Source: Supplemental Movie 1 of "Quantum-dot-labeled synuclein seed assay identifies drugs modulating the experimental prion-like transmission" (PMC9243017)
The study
The authors label preformed fibrils of alpha-synuclein, sonicated into small "seeds", with quantum dots, inject them into the striatum of one hemisphere of adult mice, and follow them in living acute brain slices. They use the slices to study how seeds behave in tissue and to test drugs.

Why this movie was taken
It is the basic, drug-free recording of the seeds. Wild-type C57BL/6J mice; coronal slices 200 µm thick, containing striatum, corpus callosum and cortex, prepared 1 h after injection and kept at 37 °C in 95% O2/5% CO2. Grey is bright field; magenta is quantum-dot fluorescence (emission about 705 nm), marking the seeds. The file opens with an overview of the slice, with both hemispheres; a later closer view, with a printed clock and 100 µm scale bar, appears to be the hemisphere opposite the injection. Methods give one image every 20 s, bright field and fluorescence alternating; playback timing is otherwise not stated.

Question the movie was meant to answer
Are labelled seeds detectable away from the injected side, where are they, and do they move, and if so how?

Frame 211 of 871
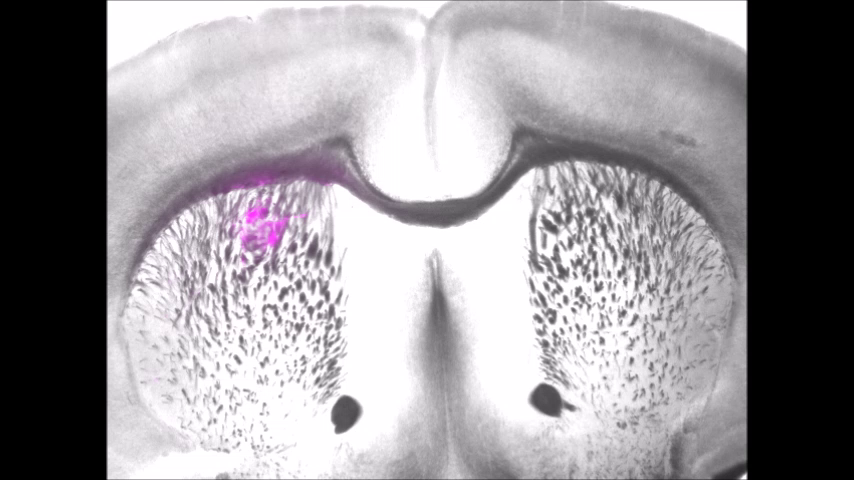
This living slice joins two mirror-image striata beneath the cortex through the corpus callosum. Myelin scatters transmitted light, so the callosum, the paired anterior commissures and the axon bundles threading each striatum look dark, while the cell-rich striatal neuropil between the bundles looks pale. Striatal neurons receive input from cortical neurons of both hemispheres, and some of those axons cross in the callosum, giving a possible anatomical route between the sides.

Alpha-synuclein is normally a presynaptic protein; in other work, fibril seeds enter cells and template misfolding of the native protein. Here the question is earlier: how far the seeds get, and how they move once there.

At this stage the seeds are concentrated in the dorsal striatum of the injected side, as a patchy deposit among the fibre bundles. Weaker quantum-dot signal extends along the overlying callosum and fades toward the midline, with a few faint specks in the lateral striatum. Injection fluid probably spread along the white matter or leaked back up the needle track, though uptake and axonal transport could contribute. The opposite hemisphere shows no clear signal, but sparse seeds could be missed at this magnification. A single overview cannot show movement, and the signal reports quantum dots, not fibril integrity.

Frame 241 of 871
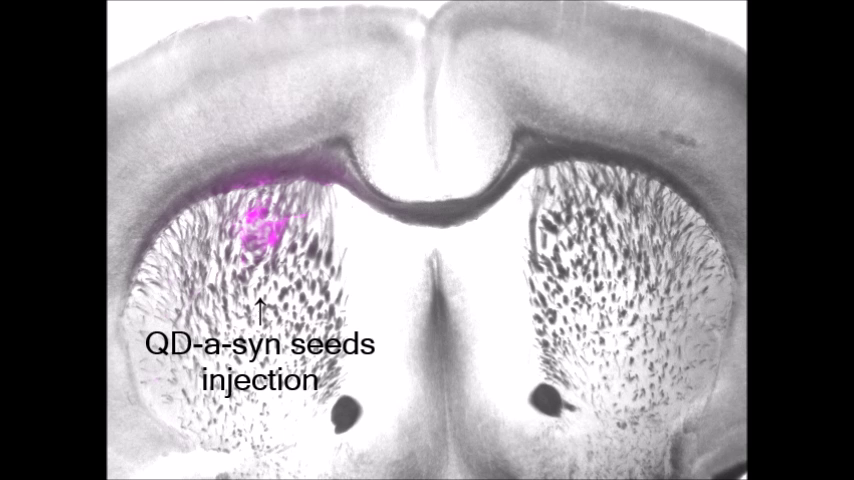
The seeds did not visibly move or spread over this interval. The deposit, the callosal signal and the faint lateral specks are unchanged, and so are the fibre bundles, so this is most likely the same still image held on screen. It says nothing about whether the seeds are mobile.

The added label confirms that the dorsal striatal deposit is the injection site, which makes it the source against which any distant signal should be judged. The seeds there form uneven clumps and strands among the axon bundles, and one thin streak reaches medially from the deposit. Such a pattern would fit injected fluid following paths of low resistance, perhaps along bundle edges, a small vessel or a tissue cleft, but at this magnification seeds outside cells cannot be told from seeds already taken up by neurons or glia.

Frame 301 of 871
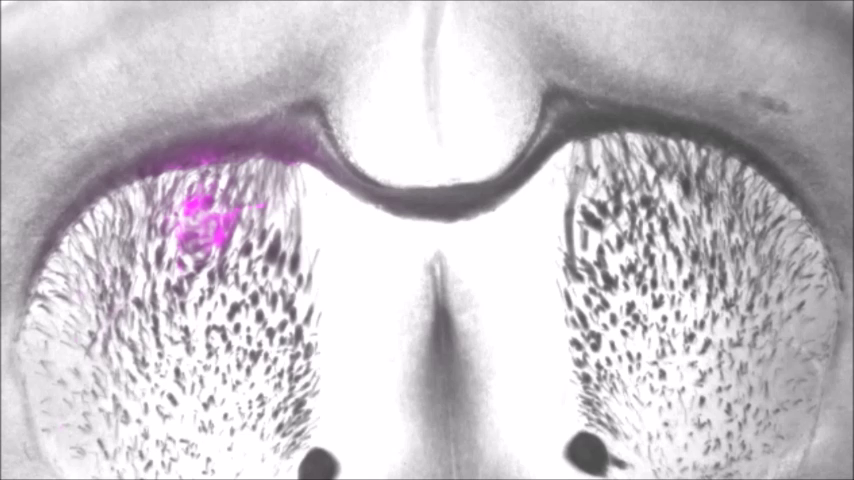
The seeds did not visibly redistribute: the clumps, the medial streak and the callosal signal keep the same arrangement relative to the fibre bundles, so this is the same still image enlarged, not spread in the tissue.

The enlargement does show the callosal seeds better. They are densest along the callosum's lower border, directly above the deposit, and a weaker haze follows the white matter laterally as well as toward the midline. Spread in both directions fits injected fluid running between parallel axons, which in other infusion work offer a low-resistance path; directed axonal transport is not needed to explain it. The opposite callosum lacks this tint, so myelin autofluorescence alone is an unlikely cause, although scattered light may add to the haze. No clear seed trail crosses the overlying cortex, so the needle track probably lies outside this section or retained few seeds. The opposite striatum still shows no clear signal at this scale.

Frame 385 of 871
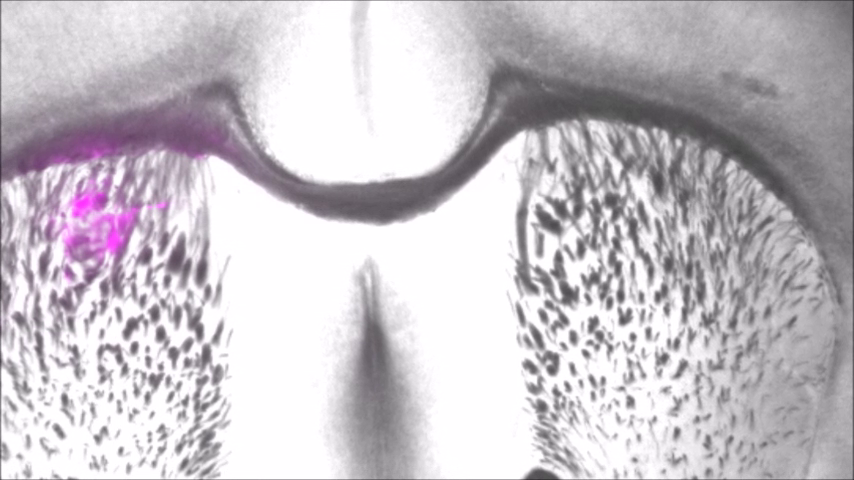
The seeds still show no movement: deposit, streak and callosal signal keep their arrangement relative to the fibre bundles while the view pans and enlarges toward the opposite hemisphere, so this remains one still image.

The callosal bridge between the hemispheres is now easier to judge. Seed signal is strong above the injected striatum, weakens along the descending medial arm of the callosum and is barely detectable at the midline, with no clear signal in the opposite arm or striatum. That gradient suggests bulk fluid spread loses reach before the midline. Diffusion alone probably could not cover the millimetres between striata in about an hour, since particles this size would move perhaps 100 µm. Fast axonal transport, at roughly 1 µm/s or more in other work, could, and a few carried seeds would be too sparse to see here. Cerebrospinal fluid or perivascular flow is another possible route. Higher magnification on the uninjected side is needed to tell absent seeds from rare ones.

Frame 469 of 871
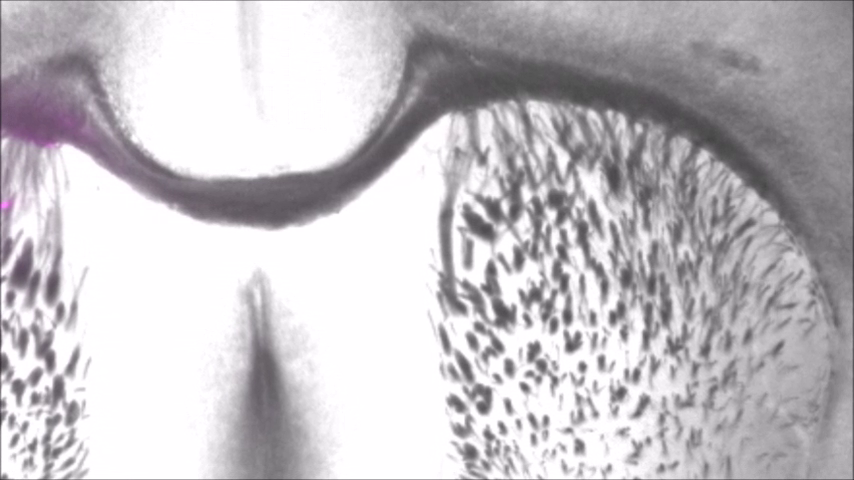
The seeds show no movement here: the view only travels further across the same still image, leaving the deposit behind and centring on the uninjected striatum. The seed signal still fades along the injected-side arm of the callosum before the midline, and none is clear in the opposite callosum or striatum.

On that side, thin axon bundles fan down from the callosum into the dorsal striatum and thicken among the neuropil. Some are probably corticostriatal axons, so a seed carried across by crossing axons could arrive either in the white matter or at terminals in the neuropil between bundles.

One caution applies to my earlier reading: the weak haze may look confined to white matter partly because faint fluorescence shows poorly over the near-saturated striatal neuropil and septal region. Spread into neuropil, or along the ventricular border by cerebrospinal fluid, therefore remains open, as does the presence of rare single seeds.

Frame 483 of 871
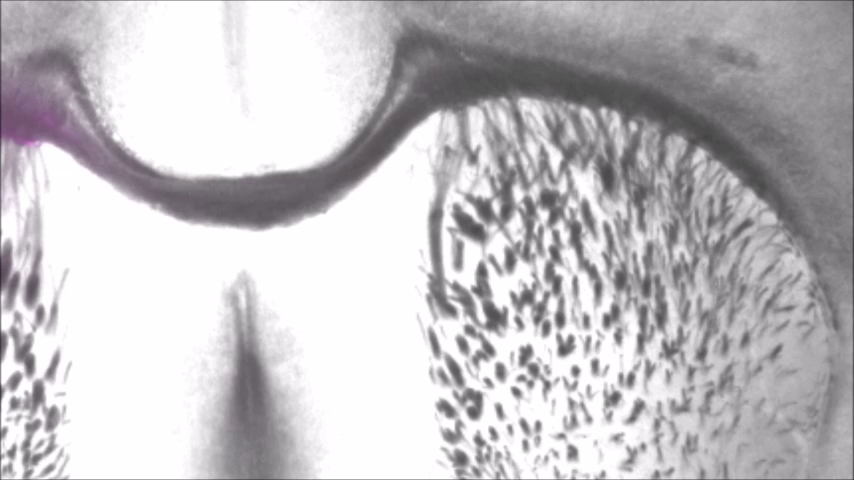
The seeds again show no movement. The medial streak beside the injected striatum passes out of view only because the field keeps shifting toward the uninjected side, so its loss is not clearance or uptake. The callosal seeds keep their position against the fibre bundles and still fade before the midline.

No seed signal is clear in the uninjected callosum, striatum or overlying cortex, even slightly enlarged. That argues against a dense front of injected fluid having reached this side in this section, but not against scattered seeds carried along axons or by fluid, which would probably be too dim and too few to register here. Distinguishing those possibilities needs single seeds followed over time at higher magnification.

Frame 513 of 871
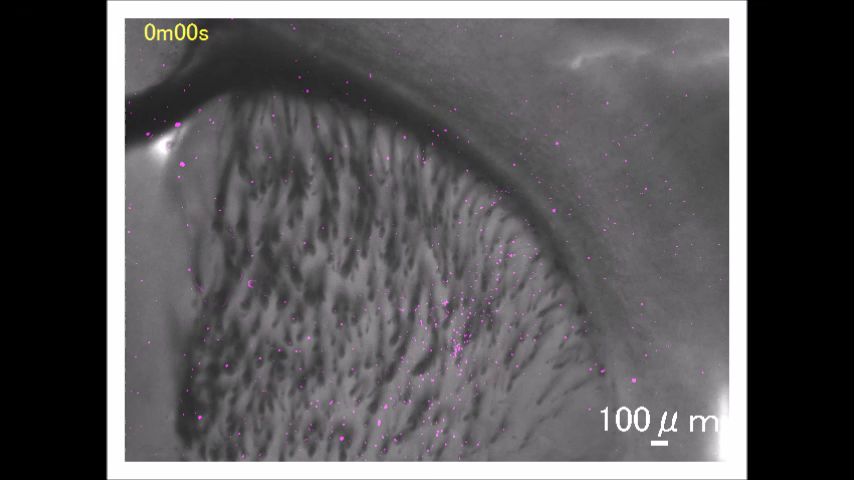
Quantum-dot-labelled seeds are detectable in the hemisphere that appears to lie opposite the injection, as scattered puncta rather than a continuous front. This is a cut to a more sensitive closer view at clock zero, so their appearance is not arrival during the interval. The earlier lack of clear signal here now looks like a detection limit, not true absence.

The puncta occur in striatum, callosum, cortex and the septal side, with a loose cluster among axon bundles in the lateral half of the striatum, about 1 mm below the callosum. Axonal delivery could favour one striatal territory, but the wide scatter also fits fluid-borne spread, and a few bright puncta lie near what is probably the ventricular corner. Seeds smeared across the cut surface during slicing remain possible too.

By the scale bar, the larger spots measure over 10 µm, so they are probably clusters or glare rather than single seeds. Whether any move must come from later times.

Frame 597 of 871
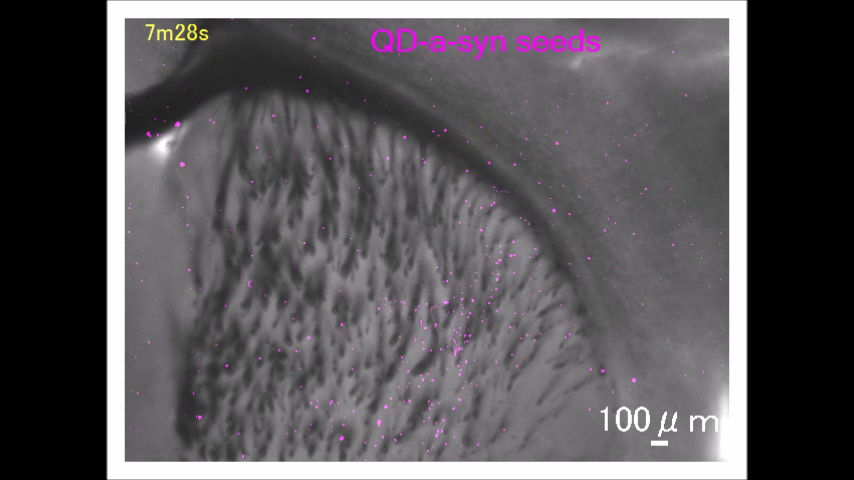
Many quantum-dot-labelled seeds, or small clusters, are moving through the uninjected side at once. About ten can be followed, most in the callosal white matter or along its edges, while neighbouring puncta stay put. The fastest clear one, in the outer part of the callosum, covers roughly 0.8 mm in the clock's 7 min 28 s, about 1.9 µm/s on average: near 1 µm/s at first, then mostly 2-3 µm/s. Another follows the inner border, facing the striatum, for about 0.4 mm at 0.9 µm/s. Others creep at 0.3-0.5 µm/s along the cortical edge and the lateral end of the tract. All these runs lead away from the midline. One seed also descends the medial striatal edge, probably the wall of the closed ventricle, at about 0.3 µm/s.

Diffusion of so large a particle could not give these directed runs, and slice drift would have carried the neighbours too. Speeds and curved paths fit motor-driven cargo inside axons, probably on microtubules; at the fastest rate a seed could cross between hemispheres within an hour. Flow along vessels or tissue clefts remains possible, especially at the ventricular wall. Direction alone cannot show whether transport is anterograde or retrograde.

The lateral striatal cluster and most cortical puncta do not visibly move, so these seeds are perhaps trapped, taken up or paused.

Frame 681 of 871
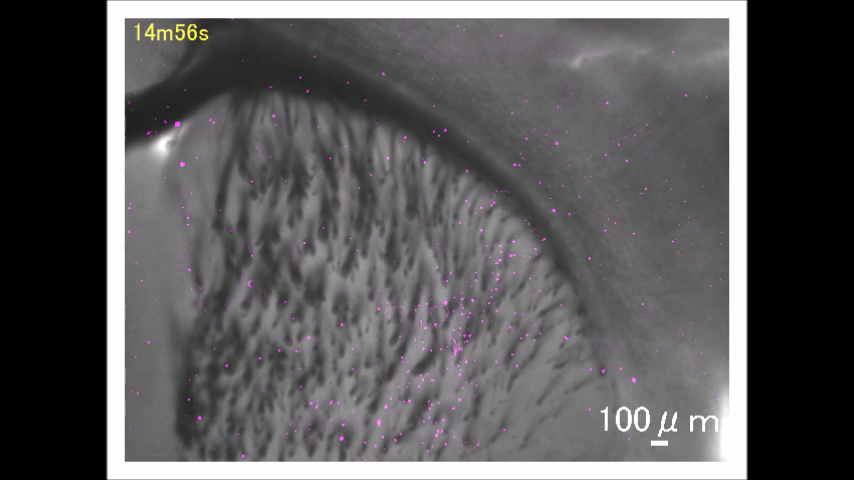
Seeds keep running laterally through the uninjected callosum, and one now makes the longest fast run so far. The quick traveller of the outer callosum covers about 1.35 mm between 7 min 28 s and 14 min 56 s, averaging 3 µm/s; it accelerates to about 6 µm/s for roughly a minute after 12 min, then slows to about 0.5 µm/s at the lateral end of the tract. A second seed on the callosum's outer edge, creeping at 0.3 µm/s at first, speeds up to about 1.2 µm/s after 12 min. A third follows the inner border for 0.4 mm at a steadier 0.9 µm/s. Several slower seeds also advance, along the cortical edge and near the lateral end, and one still descends the medial striatal edge at about 0.3 µm/s.

Each seed has its own history of speeding up and slowing down, which fits separate motor-driven cargoes in different axons better than one common flow. The peak is a warning, though: organelles in mouse axons in vivo average about 1-2.4 µm/s (PMC9718525), so 6 µm/s is fast for a motor, and the shared lateral direction also suits fluid moving along the tract.

The lateral striatal cluster still does not visibly move, so long-range mobility is confined to white matter and tissue borders.

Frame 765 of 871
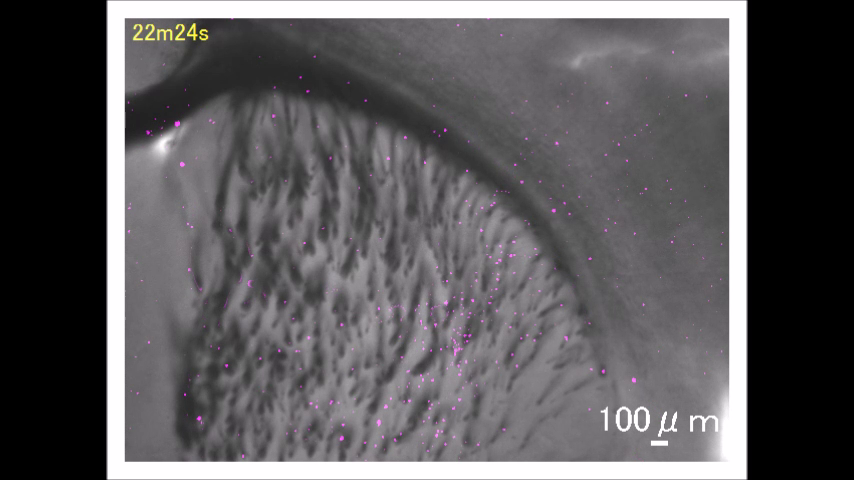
Transport in the uninjected callosum continues strongly to 22 min 24 s. The seed, or small cluster, on the callosum's outer edge advances laterally almost 1 mm in this interval, about 2.2 µm/s on average and up to 3.7 µm/s near 20-21 min. On the inner border a second seed sets out from beside the earlier traveller and leaves it behind, covering 0.5 mm at 1.2 µm/s while that traveller slows to 0.4 µm/s. Another follows the cortical edge at about 0.7 µm/s, and one goes on past the lateral end of the tract at about 1 µm/s. Seeds running a few tens of micrometres apart at such different speeds are hard to explain by uniform flow; motors in separate axons, which start, pause and slow independently, fit better.

Movement is not limited to the tract. At the medial striatal edge one seed creeps ventrally by about 45 µm past a fixed neighbour, another lower down covers about 0.1 mm, and a third climbs from the ventricular corner into the callosum. These could be in axons, or carried along the ventricular wall or a vessel.

The lateral striatal cluster keeps its pattern throughout, so its seeds are probably bound, internalised or trapped in narrow extracellular space. Blocking microtubules or ATP supply would separate motors from tract-guided flow.

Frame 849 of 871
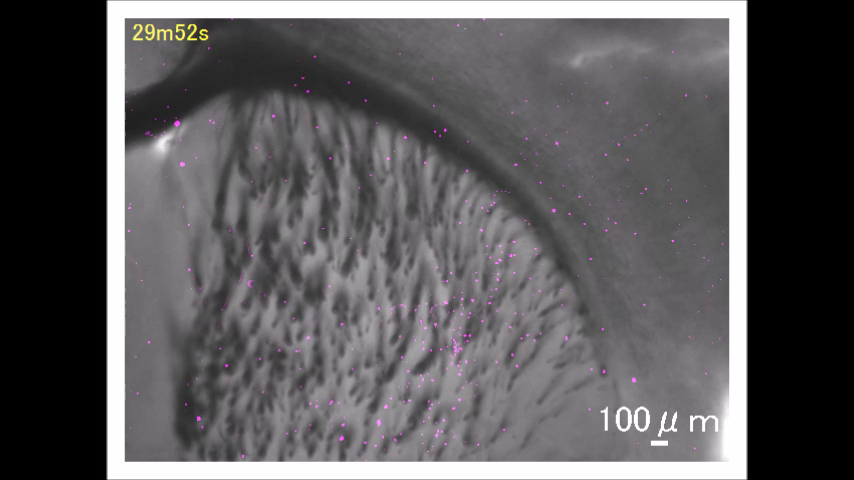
Seeds in the uninjected hemisphere are still travelling half an hour into recording. The seed on the callosum's outer edge covers another 0.93 mm by 29 min 52 s, averaging 2.1 µm/s. Much of its route matches that of the earlier fast traveller, yet it moves at about 2 µm/s where that one reached 6 µm/s and faster than it did nearer the midline. A steady stream along a shared channel should give similar speeds in the same place, so this favours independently driven cargo, although flow that varies in time is not excluded.

Other seeds advance too. The follower on the inner border runs at nearly 2 µm/s until about 24 min and then fades from view, and the cortical-edge seed slows to about 0.4 µm/s. In the medial callosum one seed from the ventricular corner crosses the tract at 0.65 µm/s, and another appears near 28-29 min and moves laterally at about 2 µm/s. Along the medial striatal edge two seeds continue ventrally at 0.2-0.5 µm/s, one of them leaving its fixed neighbour behind, so the pair there separates by movement.

At the medial flank of the lateral striatal cluster a faint group changes in place between about 23 and 27 min, then fades; it may be confined motion, loss of focus or blinking. Most of the cluster keeps its pattern, so a small mobile population coexists with a large, probably bound, internalised or trapped one.

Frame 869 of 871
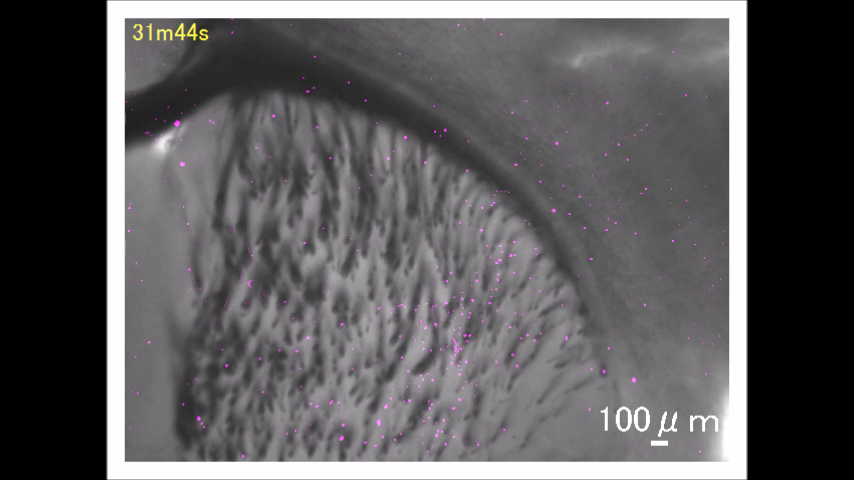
Seeds on the uninjected side are still moving in the last 1 min 52 s, so transport lasts through the whole recording. At least four can be followed, all away from the midline. The seed on the callosum's outer edge, now near the lateral end of the tract, covers another 110 µm at about 1 µm/s. Two cross the medial callosum side by side, covering roughly 100-160 µm at 1.1-1.4 µm/s, and one on the border between callosum and striatum moves about 100 µm at 0.9 µm/s after a long near-stop. Restarting after a pause is common for motor cargo in other axons. Continued movement also suggests that the slice has not run out of energy, if motors are responsible.

The lateral striatal cluster, most cortical puncta and the brightest spots beside the ventricular corner keep their places.

Overall, labelled seeds occupy striatum, callosum and cortex of what appears to be the opposite hemisphere. Most stay in place, probably bound, internalised or trapped, while a minority make long lateral runs in and beside the white matter, the longest unbroken one about 2.5 mm in 31 min 44 s. Axonal transport fits well, but this drug-free movie does not test it.

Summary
Quantum-dot-labelled alpha-synuclein seeds form a patchy deposit in the injected dorsal striatum. Weaker signal follows the overlying callosum and fades before the midline (overview, frames 211-483). That overview is a single still image, so it shows distribution only; spread of injected fluid along white matter probably explains much of it.

The closer view, apparently of the uninjected side, reveals scattered puncta in striatum, callosum, cortex and septal side from 0m00s. About nine in ten of those that can be followed for at least half the recording, including the lateral striatal cluster, shift less than 15 µm, so they are probably bound, internalised or trapped. A minority move throughout the 31m44s, mostly laterally along the callosum and its borders. One covers about 2.5 mm, starting near 0.3 µm/s and later running at 2-3.7 µm/s; another covers 2.2 mm by 14m56s, peaking near 6 µm/s; slower ones move at 0.2-1 µm/s. A few descend the medial striatal edge. Path and typical speed fit motor-driven axonal transport; flow along the tract remains possible. Speeds use the printed clock (16 s per image); with the 20 s in the Methods they would be a fifth lower.

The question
Answered for presence, place and motion; not for mechanism. Labelled seeds are detectable away from the injection site, in striatum, callosum, cortex and septal side (frame 513 onward), although the uninjected side is inferred from anatomy and no seed-free slice shows how many fixed specks are background. Some seeds move: frames 513-869 show directed, tract-following runs with changing speed that stationary neighbours do not share, which excludes slice drift and simple diffusion. The lateral striatal cluster looks much the same in frames 513, 681 and 869.

The movie does not show seeds crossing the midline, so how they arrived is unknown. It also cannot establish that they are inside axons, which motor carries them, or whether the quantum dots still report intact fibrils.

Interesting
1. The callosal runs all led away from the midline. This could mean polarised transport in crossing axons, for example from terminals in the injected striatum back toward cell bodies in the opposite cortex, or fluid flow. Shared direction: fairly sure, from over ten runs. In a companion recording of this study, 19 of 21 drug-free runs went the direction its authors label retrograde, and only three runs remained after a dynein inhibitor. That supports motors, although rundown or departure of mobile seeds between recordings could contribute. Fibrils travel both ways in cultured cortical axons (PMC4789229). Test: a time-matched vehicle control, inert particles of similar size, and labelled axons of known origin.

2. The striatal cluster lies more lateral and deeper than the mirror position of the injection site. Seeds may collect where particular axons terminate or cells take them up; slicing smear or fluid could also place them there. Position: fairly sure; meaning: unsure. Test: fix brains before sectioning, reconstruct serial sections and stain for neurons, glia and terminals.

3. Seeds creep ventrally along the medial striatal edge, and at least one passes from the ventricular corner into the callosum, so there may be a second route, perhaps along the ventricular wall or vessels. Movement: fairly sure; route: low confidence. Test: inject unconjugated quantum dots or a fluid tracer, section with the uninjected side cut first, and stain ependyma and vessels.

